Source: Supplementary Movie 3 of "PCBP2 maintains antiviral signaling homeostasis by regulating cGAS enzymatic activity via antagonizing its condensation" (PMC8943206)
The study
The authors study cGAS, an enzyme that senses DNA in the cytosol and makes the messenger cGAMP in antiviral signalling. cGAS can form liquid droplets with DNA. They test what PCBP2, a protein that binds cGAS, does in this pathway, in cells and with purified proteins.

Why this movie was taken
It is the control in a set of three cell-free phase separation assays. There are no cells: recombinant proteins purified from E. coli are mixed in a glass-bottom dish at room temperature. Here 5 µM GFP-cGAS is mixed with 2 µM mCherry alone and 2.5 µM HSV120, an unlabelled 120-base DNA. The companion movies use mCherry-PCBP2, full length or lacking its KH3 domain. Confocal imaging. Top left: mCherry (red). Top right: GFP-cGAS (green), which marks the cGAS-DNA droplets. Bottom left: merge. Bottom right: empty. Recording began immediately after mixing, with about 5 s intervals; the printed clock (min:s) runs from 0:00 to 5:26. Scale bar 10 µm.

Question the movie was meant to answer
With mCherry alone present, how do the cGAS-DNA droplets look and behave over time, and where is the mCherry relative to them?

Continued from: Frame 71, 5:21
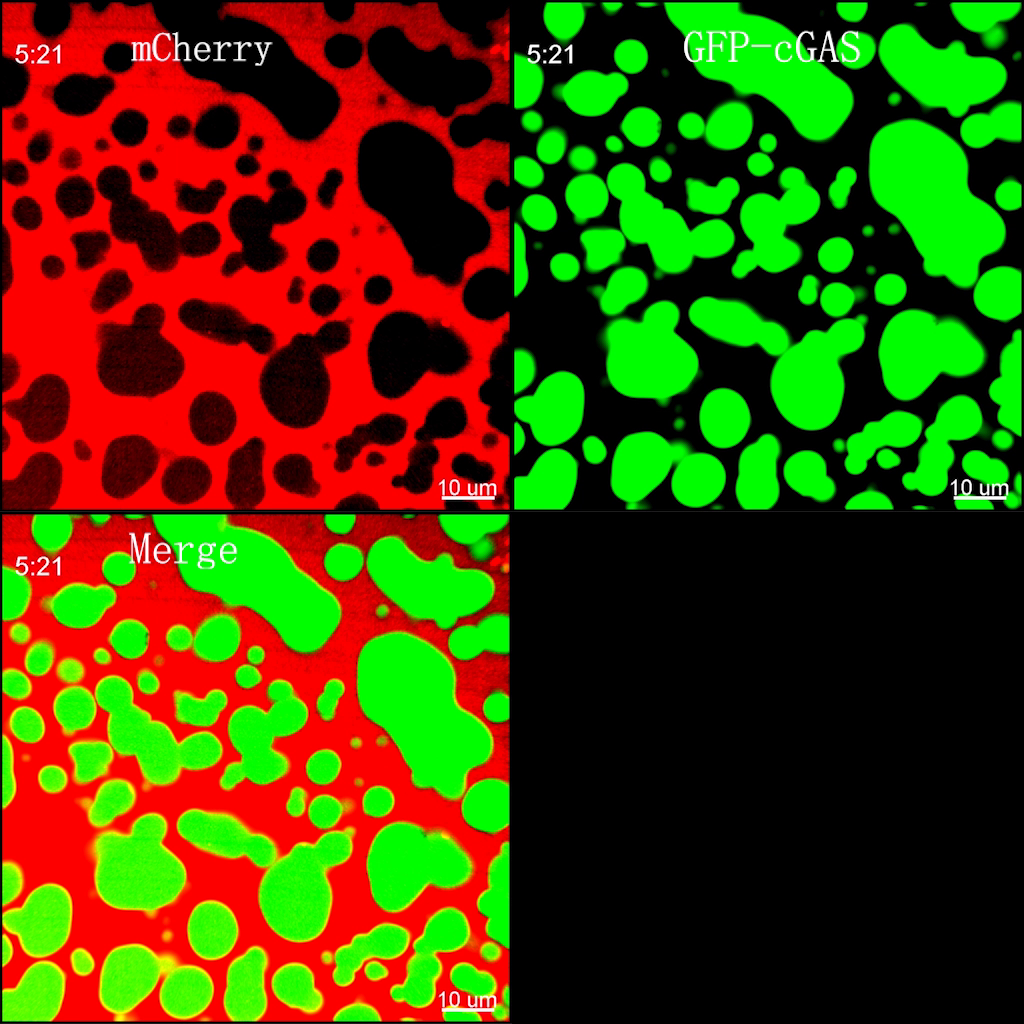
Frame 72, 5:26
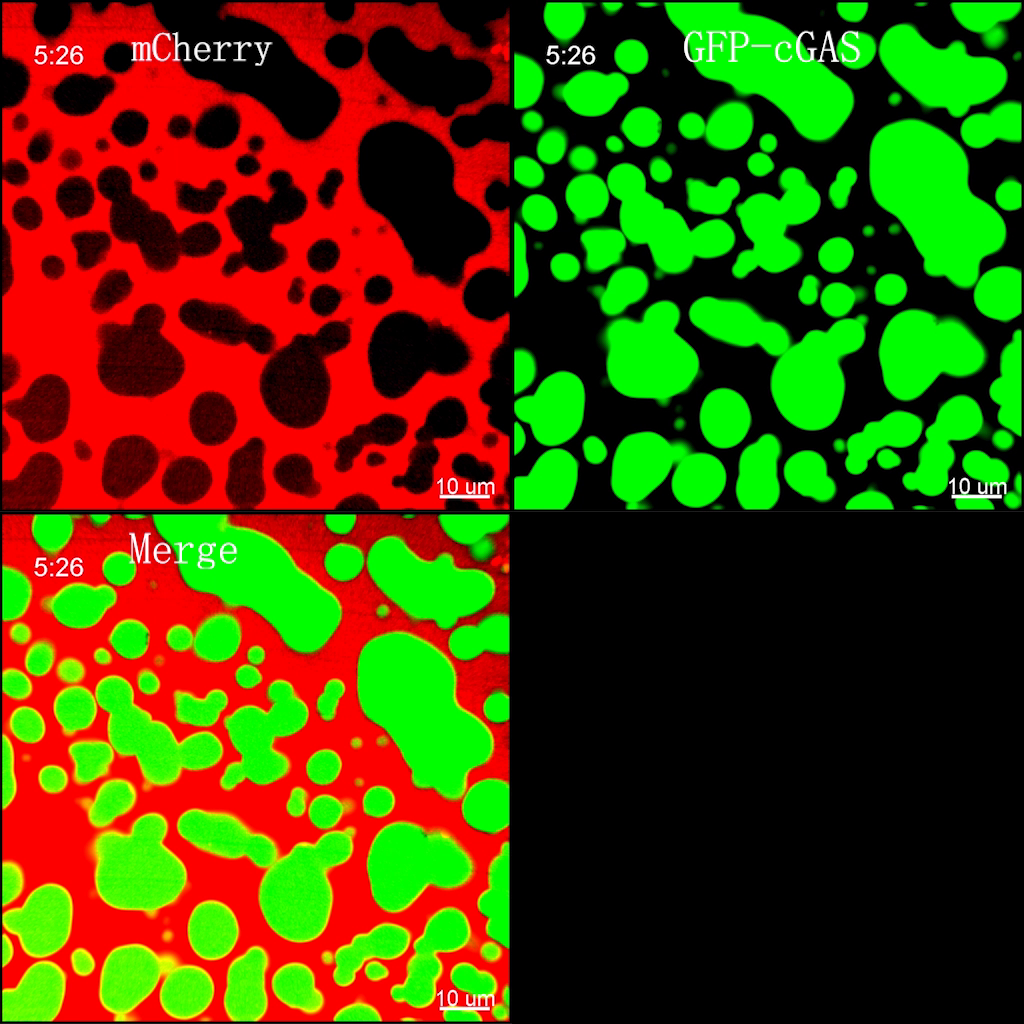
The cGAS-DNA layer has almost stopped gaining material, while its contacts go on relaxing slowly. The solution's grain shows a new image at 5:26. The only addition is a small bud about 1 to 1.5 µm across on the side of the three-lobed body's large upper-left lobe; no isolated droplet arrives. Supply from solution has probably nearly run out. The bridge that joins the small droplet to the body is now about 4.6 µm wide, and the third lobe's neck about 3.2 µm.

Over the movie, cGAS and DNA condense quickly, and droplets then collect into lobed bodies that round up only over minutes. The three-lobed body's upper neck has gone from about 4.0 to 5.3 µm since 0:00, whereas a lone droplet about 11 µm across gained only about 0.2 µm. That fits a very viscous liquid, with adhesion to the glass perhaps slowing it; bleaching recovery would help separate these.

mCherry remains mainly outside, and the bright rims in the merge have no matching enrichment in its own channel, so they are probably blurred edges overlapping. Faint mCherry inside droplets on the brighter side has climbed, but so has the solution. The tag shows no visible affinity for the droplets, so clear enrichment of mCherry-PCBP2 would point to PCBP2 itself.

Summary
CGAS and DNA condense because each binds the other at several sites, building a network that separates from solution. At 0:00 GFP-cGAS bodies from about 1 µm across to about 40 µm long are already present, so condensation and early merging preceded recording. The picture is renewed only at 0:51 and then about every 46 s; between these times it repeats down to its grain, so stillness there says nothing. Clear newcomers, probably settling from above, cover about 150 µm² at 0:51, 30 to 50 µm² at each of the next three updates, about 4 µm² at 3:54 and almost nothing at 4:40 and 5:26. Supply is probably gradual and running out.

Arrivals lengthen chains and join lobed bodies, whose necks persist but slowly widen. The bridge between a small droplet and the three-lobed body grows from about 1.5 µm at 0:51 to 4.6 µm at 5:26, and that body's upper neck from 4.0 to 5.3 µm, while a lone droplet about 11 µm across gains only about 0.2 µm. This fits a very viscous liquid, perhaps slowed by adhesion to the glass. mCherry's signal also rises at every update, outside the droplets and faintly inside them.

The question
With mCherry alone, cGAS-DNA droplets are smooth, rounded or lobed and mostly stationary; they gain neighbours and coalesce over minutes. mCherry stays mainly in the surrounding solution: newcomers leave dark mCherry voids, which remain at 5:26, and mCherry's own channel shows no enriched rim. The companion movies give the contrast: full-length mCherry-PCBP2 lights up as rims on smaller, rounder droplets, whereas the form lacking KH3 is dimmer inside the droplets than outside, as the tag is here. This supports KH3-dependent recruitment rather than tag affinity. The movie answers location clearly but qualitatively, since slight entry is possible. It answers behaviour only partly, because initial formation was missed, updates are sparse, and saturated signals hide internal mixing and prevent a partition ratio. cGAMP production is not visible.

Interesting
First, mCherry brightens by nearly half in the dimmer solution, and faint signal inside droplets on the brighter side about triples on the display scale. Protein could be spreading through a poorly mixed dish and entering slightly, or more stray or out-of-focus light could be collected. The rise is certain, its cause is not. Unsaturated z-stacks, a premixed sample and an mCherry-only dish would help separate these.

Second, necks widen slowly and unevenly. In other work, cGAS droplets with 100-bp DNA recover well from bleaching 30 minutes after mixing and become gel-like over hours (PMC9417938), so these are probably still liquid but viscous; adhesion could hold some shapes, and droplets settling into clefts could add to the widening. Bleaching recovery, fusion of suspended droplets held in optical traps, and non-stick glass would test this.

Third, most small droplets persist beside large ones without obvious shrinkage, some fixed in place while a few shift by 2 to 5 µm. Transfer through solution may be too slow to see because little cGAS or DNA remains dissolved, or an elastic network may oppose it. Confidence is low over five minutes. Hour-long imaging, with dilute-phase cGAS and labelled DNA measured, would test it.

